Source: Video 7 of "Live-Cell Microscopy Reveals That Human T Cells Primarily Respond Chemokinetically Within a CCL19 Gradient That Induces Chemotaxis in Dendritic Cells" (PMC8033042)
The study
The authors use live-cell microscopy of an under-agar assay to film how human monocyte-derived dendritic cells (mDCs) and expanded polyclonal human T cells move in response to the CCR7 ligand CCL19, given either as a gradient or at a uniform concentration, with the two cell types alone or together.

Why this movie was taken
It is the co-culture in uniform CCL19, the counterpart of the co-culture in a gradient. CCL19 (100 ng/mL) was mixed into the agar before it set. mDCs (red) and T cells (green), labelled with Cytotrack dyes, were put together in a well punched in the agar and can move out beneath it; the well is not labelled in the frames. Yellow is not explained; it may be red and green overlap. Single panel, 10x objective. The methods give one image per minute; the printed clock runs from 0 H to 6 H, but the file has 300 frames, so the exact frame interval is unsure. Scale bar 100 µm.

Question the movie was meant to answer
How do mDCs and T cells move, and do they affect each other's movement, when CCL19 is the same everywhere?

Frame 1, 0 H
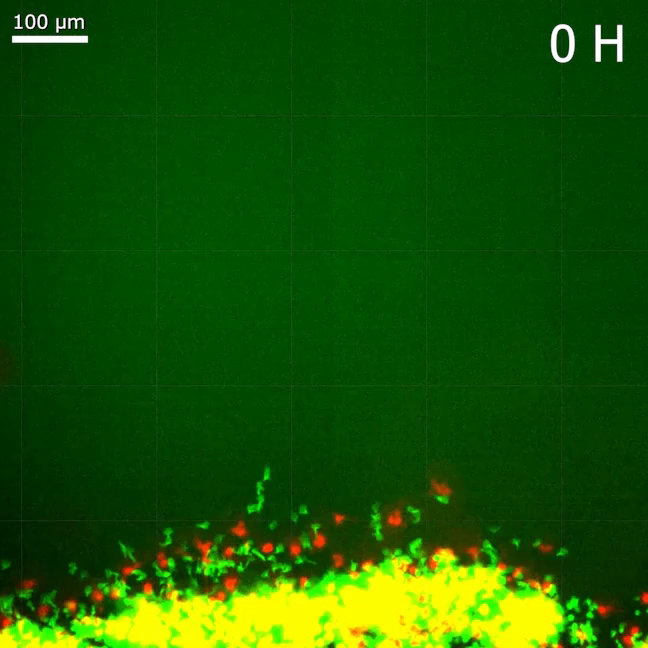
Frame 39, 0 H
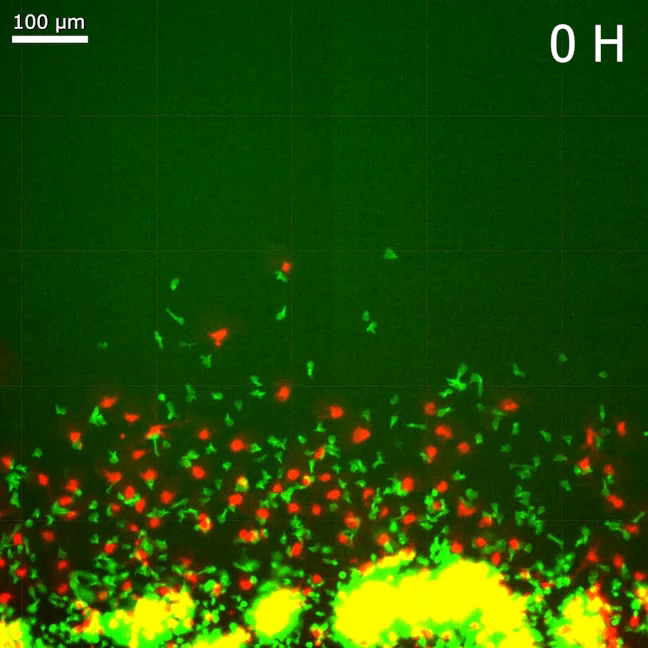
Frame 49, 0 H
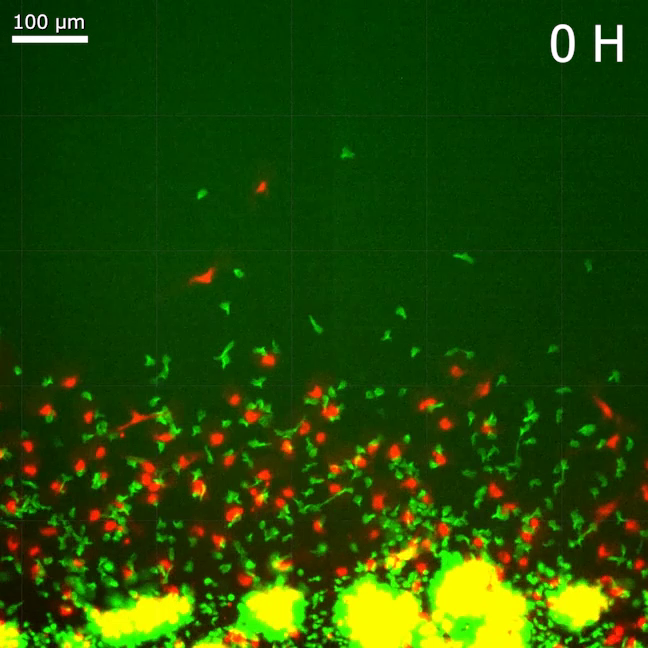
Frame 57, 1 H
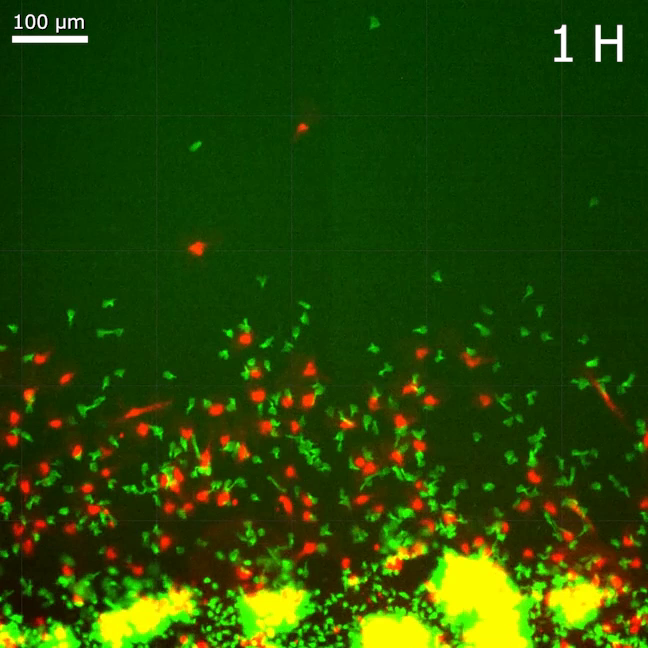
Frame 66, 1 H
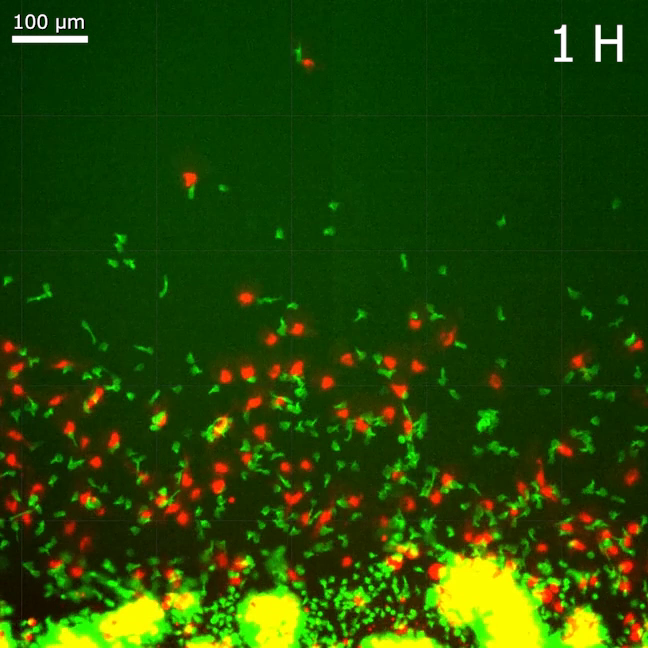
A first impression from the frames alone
MDCs stream outward strongly in nominally uniform CCL19, then lose the bias by about 3 H. Frames and notes: nearly all fringe mDCs gain ground in the first hour. The leaders fan out through 2 H, then turn sideways or back around 3 H while they keep crawling. T cells in the same field have a weaker bias. Known from other work: dendritic cells can internalise CCL19 through CCR7 and shape their own gradient. Inference: a transient self-made gradient could appear while mDCs are crowded and fade as they dilute. Persistent crawlers leaving a packed source into empty agar would look similar, and CCL19 is not imaged.

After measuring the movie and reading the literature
Dendritic cells briefly steer outward in 'uniform' chemokine
In agar meant to hold the same amount of the chemokine CCL19 everywhere, dendritic cells leaving a crowded well also turned toward the outside during the first two hours and less later; why is untested, but the chemokine may not have been uniform near the well.

No test here can settle the cause: CCL19 was not imaged, the well's content is not stated, and no movie changes mDC number alone. What follows is a measured behaviour with ranked explanations.

mDCs leaving a well beneath agar with CCL19 throughout stream outward and then less so. In the main movie 60 of 67 tracks gained ground in frames 50-100, and 66 of 91 in frames 250-300. Mean heading fell from 0.77 to 0.23 while speed fell only from 5.5 to 4.4 µm per frame. So the bias weakens but is not lost by 3 H, as the first reader wrote. Of 12 leaders at frame 60, 5 could be followed past frame 180 and 4 of them stalled or turned back.

Much of this needs no guidance. Simulated random walkers leaving a source give a fading outward heading, and mDCs without CCL19 also go out (15 of 17 tracks, then 35 of 52; Figure 1E). But unbiased walkers do not turn toward outward. These did: steering was 0.26-0.44 to frame 100 and 0.06-0.13 later; 59 of 93 tracks turned mostly outward early, 22 mostly inward. Video 3, also uniform CCL19, repeats it. Video 2, without CCL19, shows none early, but on few tracks, and 0.14 in frames 100-200, no less than the main movie then. Thus only the early steering stands out, and its contrast with no CCL19 is marginal in the main movie and firmer in Video 3.

The likeliest single cause is that the cell well began without CCL19, as the Methods suggest; diffusion would then make an outward gradient that fades five- to tenfold between 0.5 and 3 h. Late steering strongest near the well fits this, though crowding fits too. Against it, T cells alone show no steering in frames 0-100 but some in 100-200, and Video 3 steers longer than the model predicts. A self-made gradient would explain the longer steering with more mDCs and early T-cell steering only with mDCs, but each is one movie, crowded cells did not steer more, and Video 3's late leaders did not steer.

The paper plots falling straightness in uniform CCL19 and uses uniform-field displacement as a baseline (Figure 4) without calling that control directional; Figure 2 cannot show direction. Self-made gradients are known in melanoma. The modest lesson: check this 'uniform' control before using its first two hours as a baseline.

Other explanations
1) Self-made gradient by CCR7 uptake (about 20% as main cause; may add to the sink). For: steering lasts longer in Video 3, which has more mDCs (difference 0.11 [0.06,0.16] over frames 100-300); early T-cell steering seen with mDCs and not without. Against: one movie per condition, differing also in T cells and experiment; early steering in the main movie is not higher among crowded cells (0.21 [-0.12,0.54] against 0.32 [0.16,0.49]); Video 3 leaders, who should lead such a wave, do not steer in frames 100-200 (0.07 [-0.09,0.27]) or 200-300 (0.06); Figure 4A straightness is not higher with the larger mDC load (an indirect measure).
2) Mutual repulsion/crowding (about 20%). For: a turn-away-from-neighbours term is positive in both uniform movies (0.43-0.70 main, 0.19-0.30 Video 3), and late steering is strongest near the well. Against: an outward term remains beside it (0.25 [0.14,0.36] main, 0.37 [0.31,0.43] Video 3, frames 0-50); early leaders steer. Identity swaps could inflate the repulsion term.
3) Persistent walkers leaving a packed source (about 15% as the whole story; certainly part). For: simulated heading bias 0.33 falling to 0.17; the no-CCL19 movie also goes out (15 of 17 tracks in frames 50-100, 35 of 52 late); Figure 1E decays without chemokine; the late residual bias in the main movie does not differ from no CCL19 (steering difference 0.05 [-0.09,0.18]); and Video 2 has steering 0.14 in frames 100-200 against 0.10 in the main movie, so weak steering does not need CCL19. Against: the simulation has no steering, while early main has 0.26-0.44. Adding the measured steering to the simulation still gave only 0.54 against 0.77 early, so the exit angle in the model is wrong or other forces act.
4) Drift or frame artefact: unlikely.

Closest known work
Nearest opened: PMC5824962 (Susanto & Insall 2017): melanoma cells in uniform LPA break it down and migrate away from dense areas; shown there with LPP3-depleted cells and a serum-free control. Same kind of behaviour; other cell, ligand and removal route, and the mechanism is tested there but not here. What is left as new: only the measured early steering of human mDCs (2 movies) and T cells (1 movie) in this paper's uniform control.
PMC8033042 (source, opened): same movies; plots the straightness decay, no interpretation.
PMC9395945 (opened, passages): mouse DCs keep no direction in uniform or plateau CCL19 under flow but do in a steep gradient; flow refreshes the ligand.
PMC3355119 (opened, passages): monocyte CCR2 takes up CCL2 during chemotaxis; no uniform field.
PMC9234131 (opened, keyword passages): dextran as a surrogate for CCL19/CCL21 gradients in 3D chambers.
PMC6321256 (abstract only): fluorescent CCL19/CCL21.
Lead from memory, not found in 8 searches and not opened: a 2023 Science Immunology paper (Alanko and others) on CCR7 as sensor and sink for CCL19. If remembered rightly, the self-made-gradient reading is already known.

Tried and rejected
Heading bias alone as evidence of guidance: rejected, random walkers from a source and the no-CCL19 movie show it too. Repulsion as the full cause: an outward term remains. Density split in the main movie: no effect found, wide interval. The no-CCL19 contrast is weak: main minus control 0.25 [0.001,0.49], Video 3 minus control 0.29 [0.06,0.53] in frames 0-100. Video 2 is a soft control: short tracks (median 18 frames), rim poorly masked, and its sideways control axis is off zero in frames 100-200 (-0.13 [-0.20,-0.06]); Video 3's is also off zero late at some settings (-0.08 [-0.12,-0.04]). Video 1 not used for the argument (background haze). T-cell tracks are fragmentary, and Video 5 was tracked with slightly different settings. Bootstrap intervals resample tracks within one movie; they say nothing about donors or repeats. Searches: checks.

